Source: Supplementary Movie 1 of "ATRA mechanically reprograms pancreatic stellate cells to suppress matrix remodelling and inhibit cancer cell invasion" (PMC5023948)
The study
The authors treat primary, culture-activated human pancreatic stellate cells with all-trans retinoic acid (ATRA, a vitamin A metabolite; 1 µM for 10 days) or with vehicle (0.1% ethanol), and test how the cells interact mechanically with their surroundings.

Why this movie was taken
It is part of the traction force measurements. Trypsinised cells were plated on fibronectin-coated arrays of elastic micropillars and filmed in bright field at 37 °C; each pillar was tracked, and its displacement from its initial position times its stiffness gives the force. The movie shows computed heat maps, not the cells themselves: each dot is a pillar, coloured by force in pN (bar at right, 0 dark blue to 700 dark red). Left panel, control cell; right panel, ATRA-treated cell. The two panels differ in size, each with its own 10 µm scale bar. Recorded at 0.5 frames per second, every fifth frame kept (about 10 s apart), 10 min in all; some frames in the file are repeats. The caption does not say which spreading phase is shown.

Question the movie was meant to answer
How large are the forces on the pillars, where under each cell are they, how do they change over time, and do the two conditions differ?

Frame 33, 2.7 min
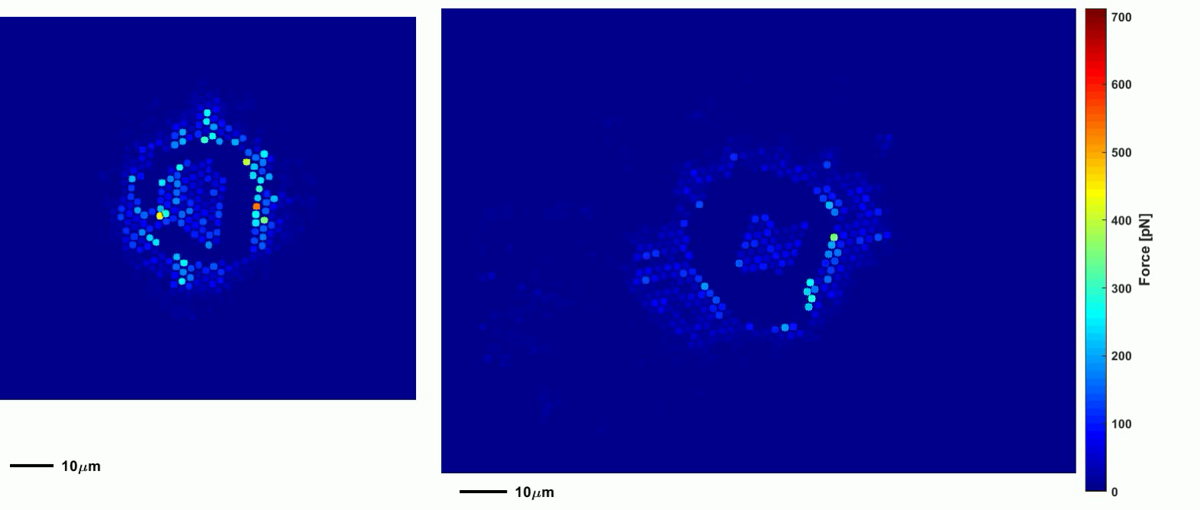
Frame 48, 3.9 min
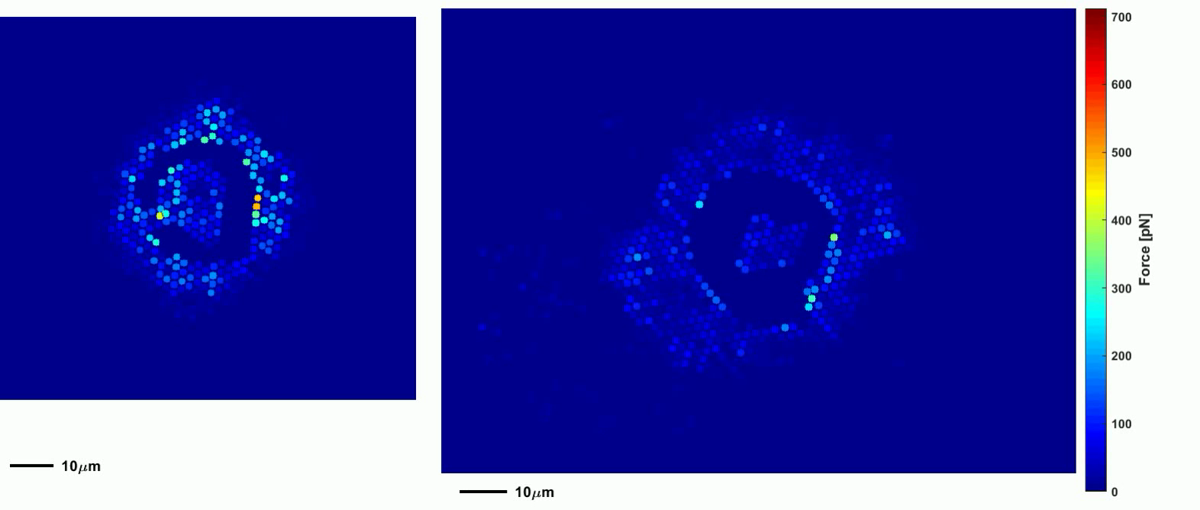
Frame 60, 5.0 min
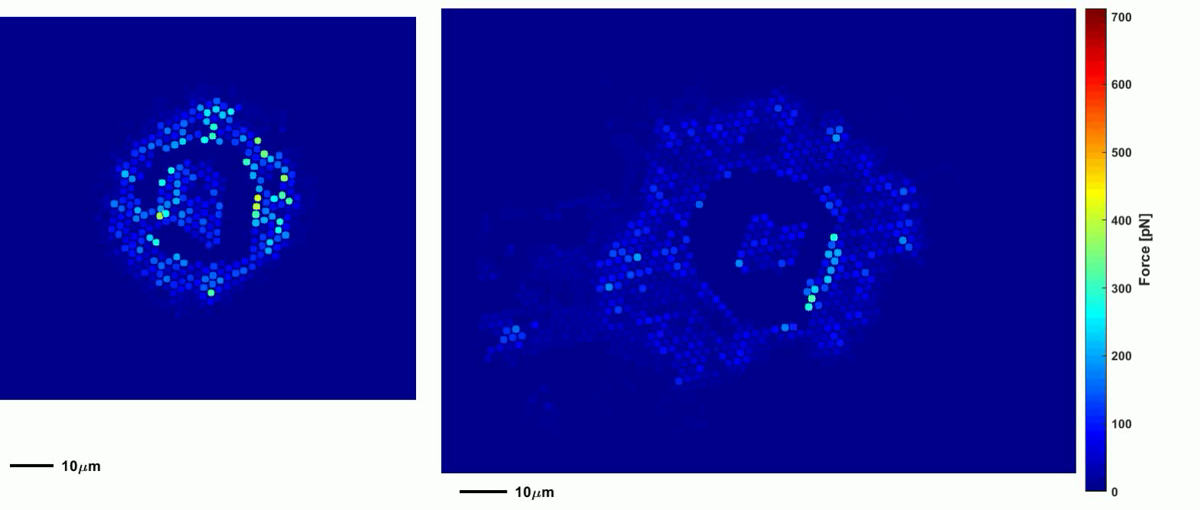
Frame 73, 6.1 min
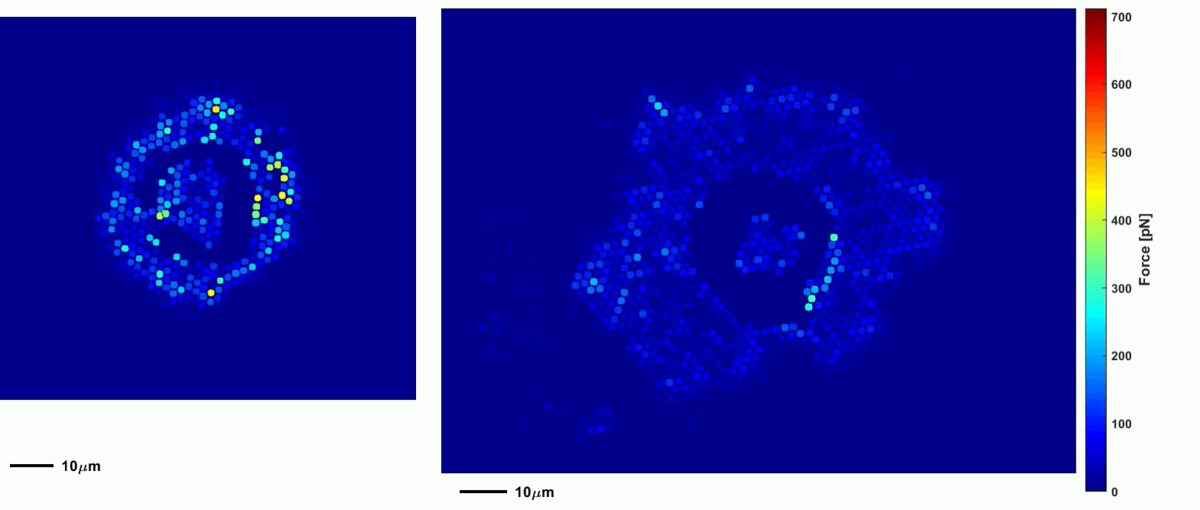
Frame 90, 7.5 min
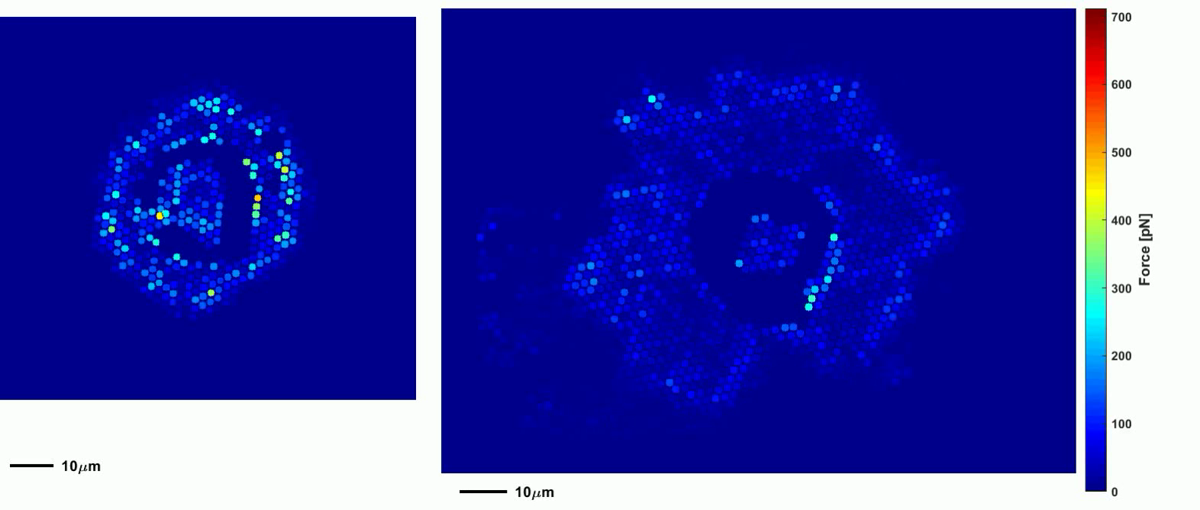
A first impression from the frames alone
The control cell empties load behind its advancing rim, while the ATRA-treated cell keeps a filled carpet of weak load. Seen: the control rim stays about two to three pillars wide as it moves out, and many pillars behind it fall to low values, leaving a low-load gap before the inner column. The ATRA-treated cell instead keeps weak load over most of its lamella behind the edge. This is a difference in spatial pattern, separate from peak force. Inference: the control cell may couple adhesion release to edge advance, whereas the treated cell may release old contacts slowly or spread tension through a weak, distributed actin network. Stage could equally explain it.

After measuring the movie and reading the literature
Treated cell does not hold force longer
The untreated cell ends with a strong outer ring and a weaker zone behind it, but that zone still carries more force than the treated cell's faint carpet, and contacts under both cells lose force as the edge moves on, so there is no sign that the treated cell lets go more slowly.

What cannot be tested comes first. The movie has one control and one treated cell, at unmatched stages, with no bright-field frames, adhesion marker or actin flow. Nothing here can show a treatment effect or a mechanism.

The first reader saw the control cell clear force behind its advancing rim while the retinoic-acid-treated cell kept a carpet of weak force, and suggested slow release of old contacts in the treated cell. I decoded the colours to force per pillar.

The late picture is real. In the last minute the control rim averages 228 pN and the zone 6-9 µm behind the edge 62 pN, ratio 0.27; the treated cell has 62 and 38 pN, ratio 0.62. The control ratio is below one half in 12 of 12 sectors, the treated in 3 of 11.

The wording needs narrowing. The control gap is not empty: its typical pillar carries 54 pN against 32 pN in the treated carpet. Nor is the carpet kept: 54% of 123 treated pillars 7-9 µm behind the edge are below half their peak, against 75% of 60 in control.

How the control gap forms is mixed. Of the 96 pN lost by gap pillars, 53 went gradually and 45 in one step at about 7 minutes, when total force fell 7.1 nN against a usual step of 0.8 nN, all around the cell, while pillars further in rose. It is visible by eye. It happened once in one control cell; a slip of the contractile network and a focus or tracking change remain equally open. Before it, the two ratios are alike at three of four edge thresholds, but at the lowest the control is already emptier, which counts against calling the cells equal.

Slow release by the treated cell is not supported. At matched distance, 5-9 µm behind the edge and before the jump, 76 of 99 treated pillars and 11 of 24 control pillars lost over 30% within three minutes, with the same direction at every loading threshold. The control counts are small, and nearer the edge the cells are similar. Faster edge movement, 2.7 against 0.8 µm/min, probably explains part of it.

The inner blank ring is mostly pillars never displayed, so it is missing data.

The paper reports peripheral control force and low treated force, using peak maps that hide unloading. Low force in fast spreading and high force in slow late spreading is known from fibroblasts on pillars. What is left is one edge-distance profile per condition and one unexplained jump.

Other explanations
(a) First reader: control couples release to advance, ATRA releases slowly. The first half fits the gradual control loss; the second is not supported: in the 5-9 µm band a larger share of ATRA pillars lost load at every load threshold. About 10% for the pair.
(b) Edge speed or stage. Equivalent radius grows 0.81 µm/min in control, 2.71 in ATRA; Fig. 1f also has ATRA cells spreading faster. At least a contributor, about 70%. The test I first used against it is weak: ATRA pillars still near the edge are few (21; 5-23) and may lie under retracting protrusions.
(c) Optics or tracking. About 50% that the frame-85 jump is technical (focus, tracking, cell-body shape); a uniform offset does not fit (bands fall while 8-10 µm rises), nor a long missing interval (rising rim pillars 88 to 79 pN). The inner blank ring is mostly never-displayed pillars (116 and 181 never-on) and is blank in the vector maps: missing data, not zero load.
(d) ATRA carpet as noise. Frame-to-frame noise 2-4 pN, so not random noise; a static optical offset cannot be excluded because off-cell pillars look masked to zero. About 15%.

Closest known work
Nearest, opened: PMC2581916 (Dubin-Thaler 2008): fibroblasts spreading on fibronectin pillars, low force in fast spreading, 5-fold rise at onset of slow late spreading, transient displacements of single pillars, and cell-body distortion of pillar images. Same: speed/force states. Left as new: only the edge-distance profile in one stellate cell per condition and one abrupt unloading event. PMC5023948 (source, opened): peripheral control force, low ATRA force. PMC10154384 (opened): RAR-beta agonist lowers pillar force and MLC-2 in cancer cells; no spatial kinetics in passages read. PMC11090405 (opened): fibroblast traction peripheral with or without myosin activity, on gels. PMC2535565 (abstract only): lamellipodium/lamellum flow boundary and adhesions.

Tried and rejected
My own first claim that the gap mostly appears in one jump: rejected (77 of 119 losing pillars lost over half earlier). 'Control pillars only gain': rejected as general; at load thresholds 40 and 60 pN, 20/62 and 24/58 control pillars 2.5-5 µm behind the edge lost >30% in 3 min before the jump. Frozen interior after 7 min: rejected. One-sided stage shift: not found, all sectors fall. Matched-area comparison: weak, ATRA 17 pillars at 1416 µm², ratio 0.76 (0.48-1.12), and the segmented area is unstable before about 3.5 min. Excluding early-loaded contacts: control 0.59 (0.43-0.80, 14 pillars), ATRA 0.65 before the jump. Nine literature searches found no edge-aligned retinoid pillar study.

